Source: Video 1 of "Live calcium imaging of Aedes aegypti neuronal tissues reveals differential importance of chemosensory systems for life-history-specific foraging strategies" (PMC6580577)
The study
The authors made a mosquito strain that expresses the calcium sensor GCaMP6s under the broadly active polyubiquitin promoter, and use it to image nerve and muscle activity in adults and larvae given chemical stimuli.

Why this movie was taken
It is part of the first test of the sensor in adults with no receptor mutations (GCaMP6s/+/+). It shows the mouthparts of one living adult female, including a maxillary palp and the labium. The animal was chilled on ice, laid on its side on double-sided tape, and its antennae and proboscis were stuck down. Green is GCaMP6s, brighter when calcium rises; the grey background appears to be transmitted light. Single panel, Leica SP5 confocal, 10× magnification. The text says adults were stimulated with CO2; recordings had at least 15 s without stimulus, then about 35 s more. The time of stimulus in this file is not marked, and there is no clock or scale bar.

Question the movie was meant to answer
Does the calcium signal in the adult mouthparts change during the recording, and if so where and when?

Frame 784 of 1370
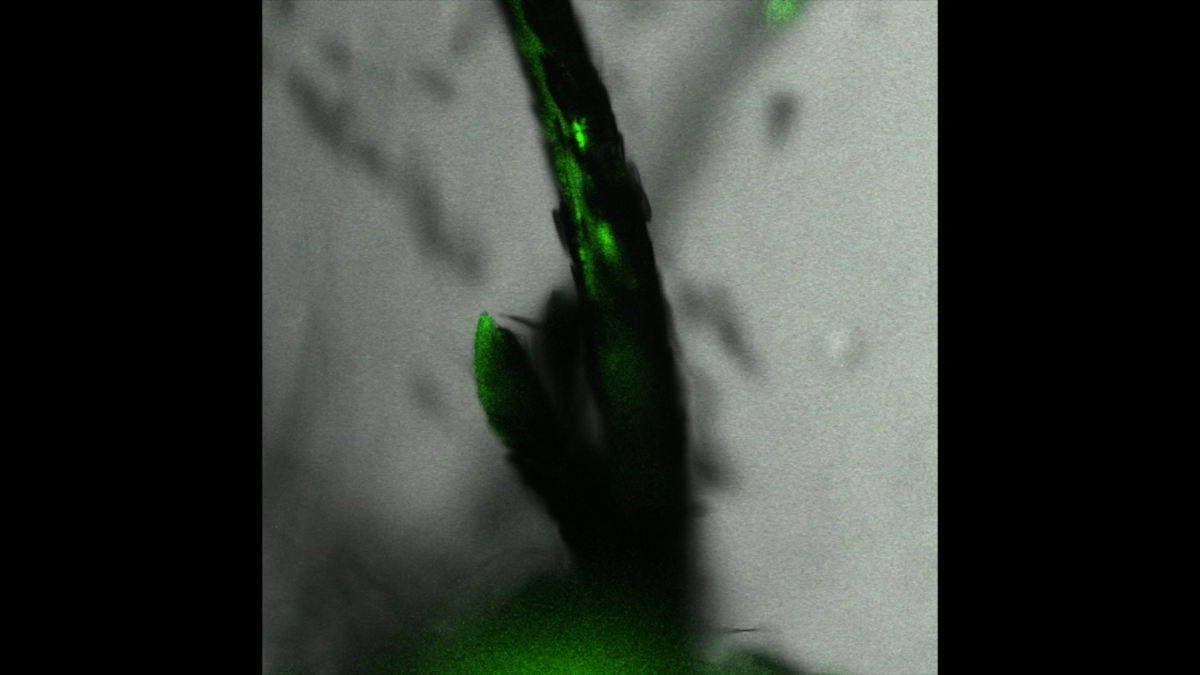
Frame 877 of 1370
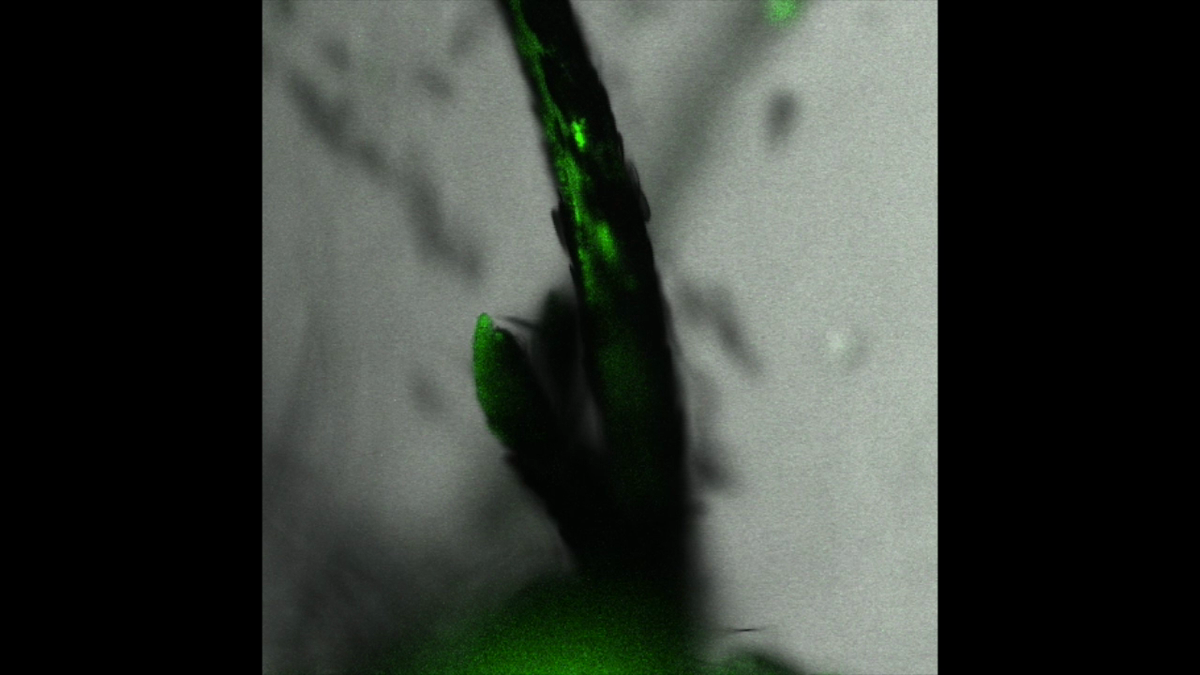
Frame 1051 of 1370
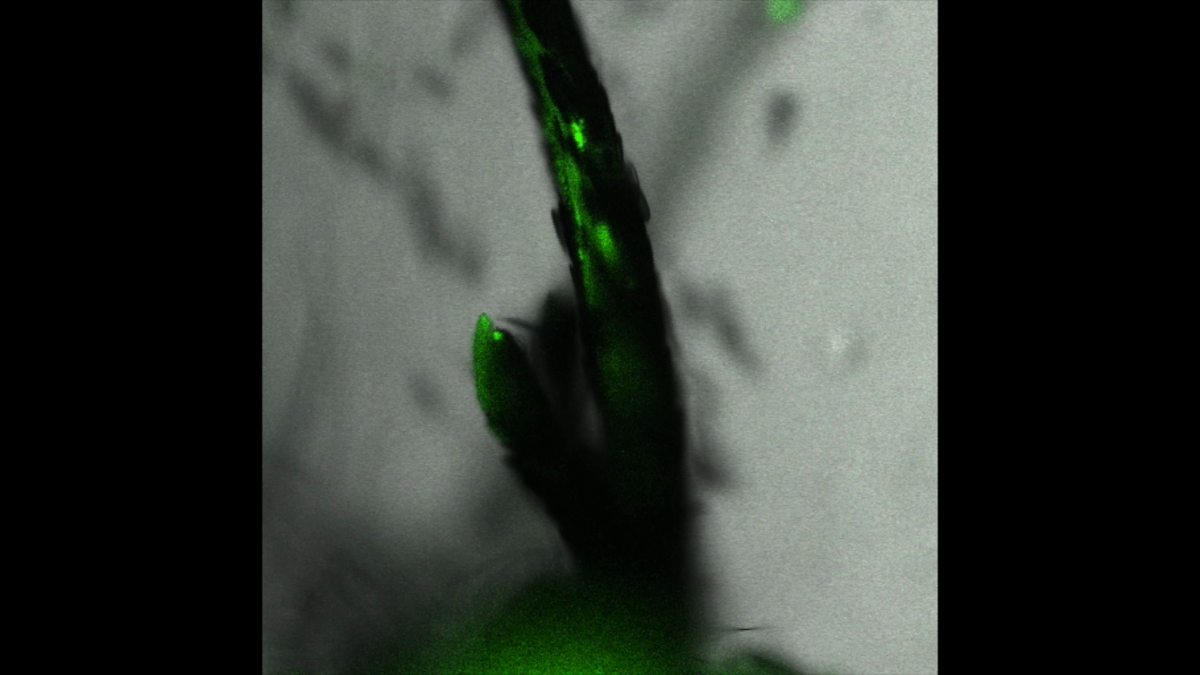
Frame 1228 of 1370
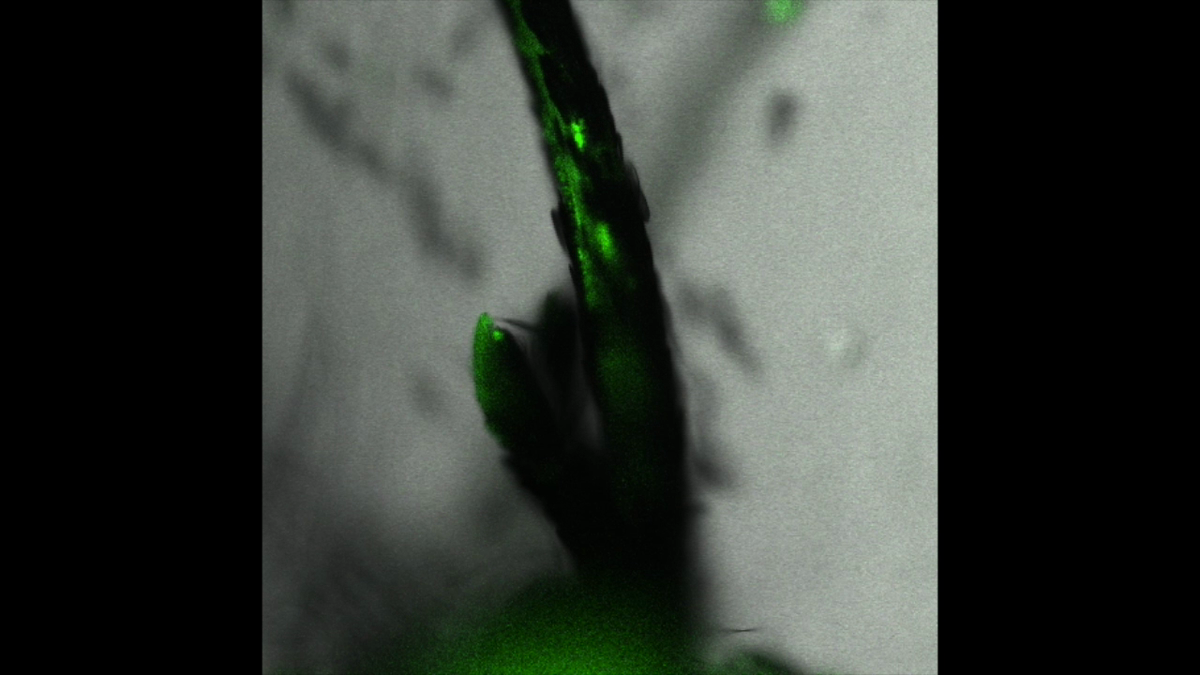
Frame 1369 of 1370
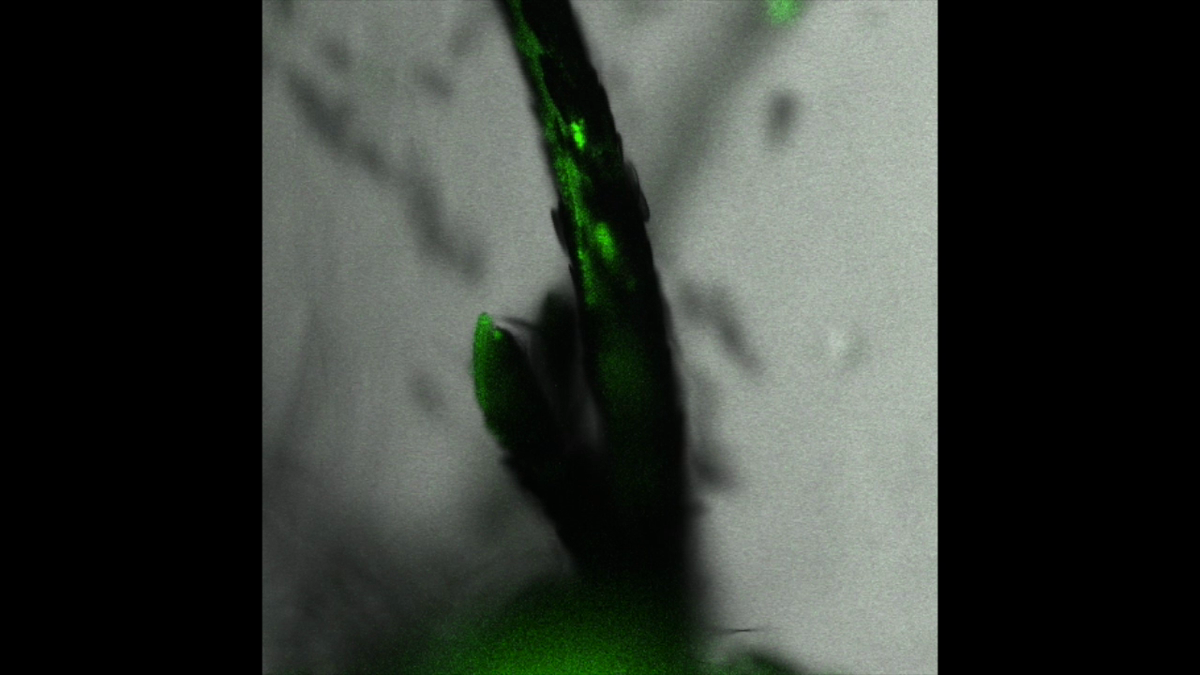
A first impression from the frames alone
One cell-sized point in the palp brightens slowly, holds, and partly fades while the rest of the palp stays level. Seen: the point is faint in frames 1-860, clearer by 939-978, compact and bright in 1051-1212, and weaker by 1290-1369. Earlier notes put the peak near three times rest and the end near 1.6 times. The palp outline, tip glow and position hardly change. The nearby bristle gives partial evidence against a focus change: it is sharpest around 619-691, when the point is weak, and softer around 1095, when the point is brightest. The bristle probably belongs to the other palp at another depth, so this is not decisive. Established: spiking lets calcium in and GCaMP6s brightens, and CO2 neurons are spread over many peg sensilla. Inference: a single focus with a rise over seconds suits one neuron, a small cluster, or a non-neuronal or stressed cell better than a whole CO2-sensing population. If it is calcium, it is the clearest local event in the movie.

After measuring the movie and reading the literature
One point near mosquito palp tip brightens slowly
In one live mosquito carrying a calcium sensor, one tiny point just behind the tip of a mouthpart feeler became about three times brighter over several seconds and then lost about two thirds of that rise, while the rest of the feeler stayed nearly level; which cell it is, and whether carbon dioxide caused it, cannot be told.

Not possible with these files, and needed for the claim: a z-stack or red reference to separate calcium from depth, a stimulus log, a no-stimulus control and a second palp. What follows rests on 1 event at 1 point in 1 animal.

The first reader saw something real. A point about 7 pixels across, just behind one palp tip, stays dim for two thirds of the movie, begins to brighten between frames 877 and 901, plateaus around 1087-1135, and has lost about 65% of its rise by the end. After tracking, it rises 3.2-fold (37 baseline standard deviations), while palp tip and body fall 7-9%. On the palp difference map nothing else reaches a tenth of it.

Is it calcium? Probably, about 70%. The point keeps its place to a pixel and brightens and fades smoothly with level neighbours. It was dim in palp positions on either side of the one where it was bright. Against this, the nearby bristle blurred by about 40% between 691 and 946 and sharpened again by 1228, and the palp edge lost about 10% of its sharpness. So pose or depth did change a little, and drift after the palp's jump at 478-550 remains a serious rival (25%). An earlier small brightening coincided with that jump and is not counted.

The antenna movie gives limited support. With no measured tissue shift, 1 of 4 nodes shows a local patch coming on alone, twice, once before frame 200. Other nodes rise together near 440-487. Slow local events therefore occur in this strain without motion, but this is another organ.

What does it mean? The paper reports a palp-tip change (mean dF/F0 1.24, four animals) and presumes CO2 neurons. Its only plot, Figure S1A, could not be opened. The spot is the only palp area whose maximum exceeds 1 in still frames; an 8-pixel disc peaks at 1.26. But its time mean is only 0.39-0.67, and movement alone gives up to 0.90 elsewhere. Whether the published response is this point is therefore open.

A single responding point does not look like a whole CO2-sensing population, and a later study found no major CO2 signal through wild-type dark cuticle with neuron-restricted GCaMP6s. One peg responding alone is not excluded. The apparent 14 s delay is weak evidence because neither stimulus nor frame rate is marked. The promoter is broadly active, so neuron, socket or sheath cell and stressed cell all remain. Socket-cell calcium in Drosophila antennae and distal campaniform sensilla on Aedes palps are leads only.

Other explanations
1) Focus or tilt drift bringing a constant bright body into plane, about 25%. For: the palp jumped at 478-550 and relaxed slowly; bristle and edge sharpness both change around the event; tip and body dim 7-9%; the spot also brightened during the jump. Against: lateral motion 1 px or less from 829; edge and bristle are nearly flat from 994 to 1204 (edge 125-132, bristle 73-79) while the spot goes 94 to 138 to 122; no neighbouring structure appears. Not excluded. 2) Display artefact, droplet or debris, about 5%. Against: blue flat near 20, red rises in roughly the green colour-table ratio (spot 0.25, tip 0.29), fixed place, no saturation. Within the calcium reading (all inference): 3) mechanosensory or support cell of a distal sensillum, about 35%; no socket shape could be resolved. 4) one capitate-peg group, CO2-evoked or spontaneous, about 20%; one peg responding alone is not excluded. 5) Injured or stressed cell, about 20%; the animal was chilled and taped, against it the signal loses 65% of its rise. 6) Other or unassignable, about 25%.

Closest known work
Nearest: PMC6580577 (source, opened): same movie, reports a palp-tip change and presumes CO2 neurons. Left as new: confinement to one point, its time course, and that the rest of this palp stays level. PMC11917485 (opened; text only): GCaMP6s in Gr1 CO2 neurons of the same organ with 1-s CO2 pulses; wild-type cuticle 'failed to exhibit major increases', yellow mutants 2-4 times stronger. Differs: neuron-restricted, stimulus-locked, up to 1% CO2. PMC8777253 (opened): in Drosophila antennae some tormogen (socket) cells show calcium rises after VUAA1, sampled every 5 s; differs in species, organ and preparation. PMC11606296 (opened): 5.4 µm campaniform sensilla at the distal end of Ae. aegypti palps, plus chaetica; anatomy only. PMC12582328 (opened): capitate-peg ultrastructure; no activity. PMC4980486 and PMC4510484 (seen in search only): slow or single-cell epithelial calcium events in Drosophila.

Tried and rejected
Repeated frames: collapsed to 60 images. Motion: palp registered; the 457-502 rise was dropped because of movement. Saturation: none. Bleaching: wrong direction. Colour bleed or droplet: not supported. Width test: kept only as weak evidence; several baseline fits on the dim spot failed (frames 34, 103, 409, 433). Socket or ring shape: not resolved. Claim that sharpness 'hardly changes' from 946: withdrawn, since the bristle does change; only 994-1204 is near flat. Claim that the published number must come from this spot: withdrawn (mean 0.39-0.67 against 1.24; movement and tip-margin values up to 0.90 and 0.74). Antenna node 4: blurred and gradual, possibly focus, so not counted as an independent event. Eye loci: not a usable control.

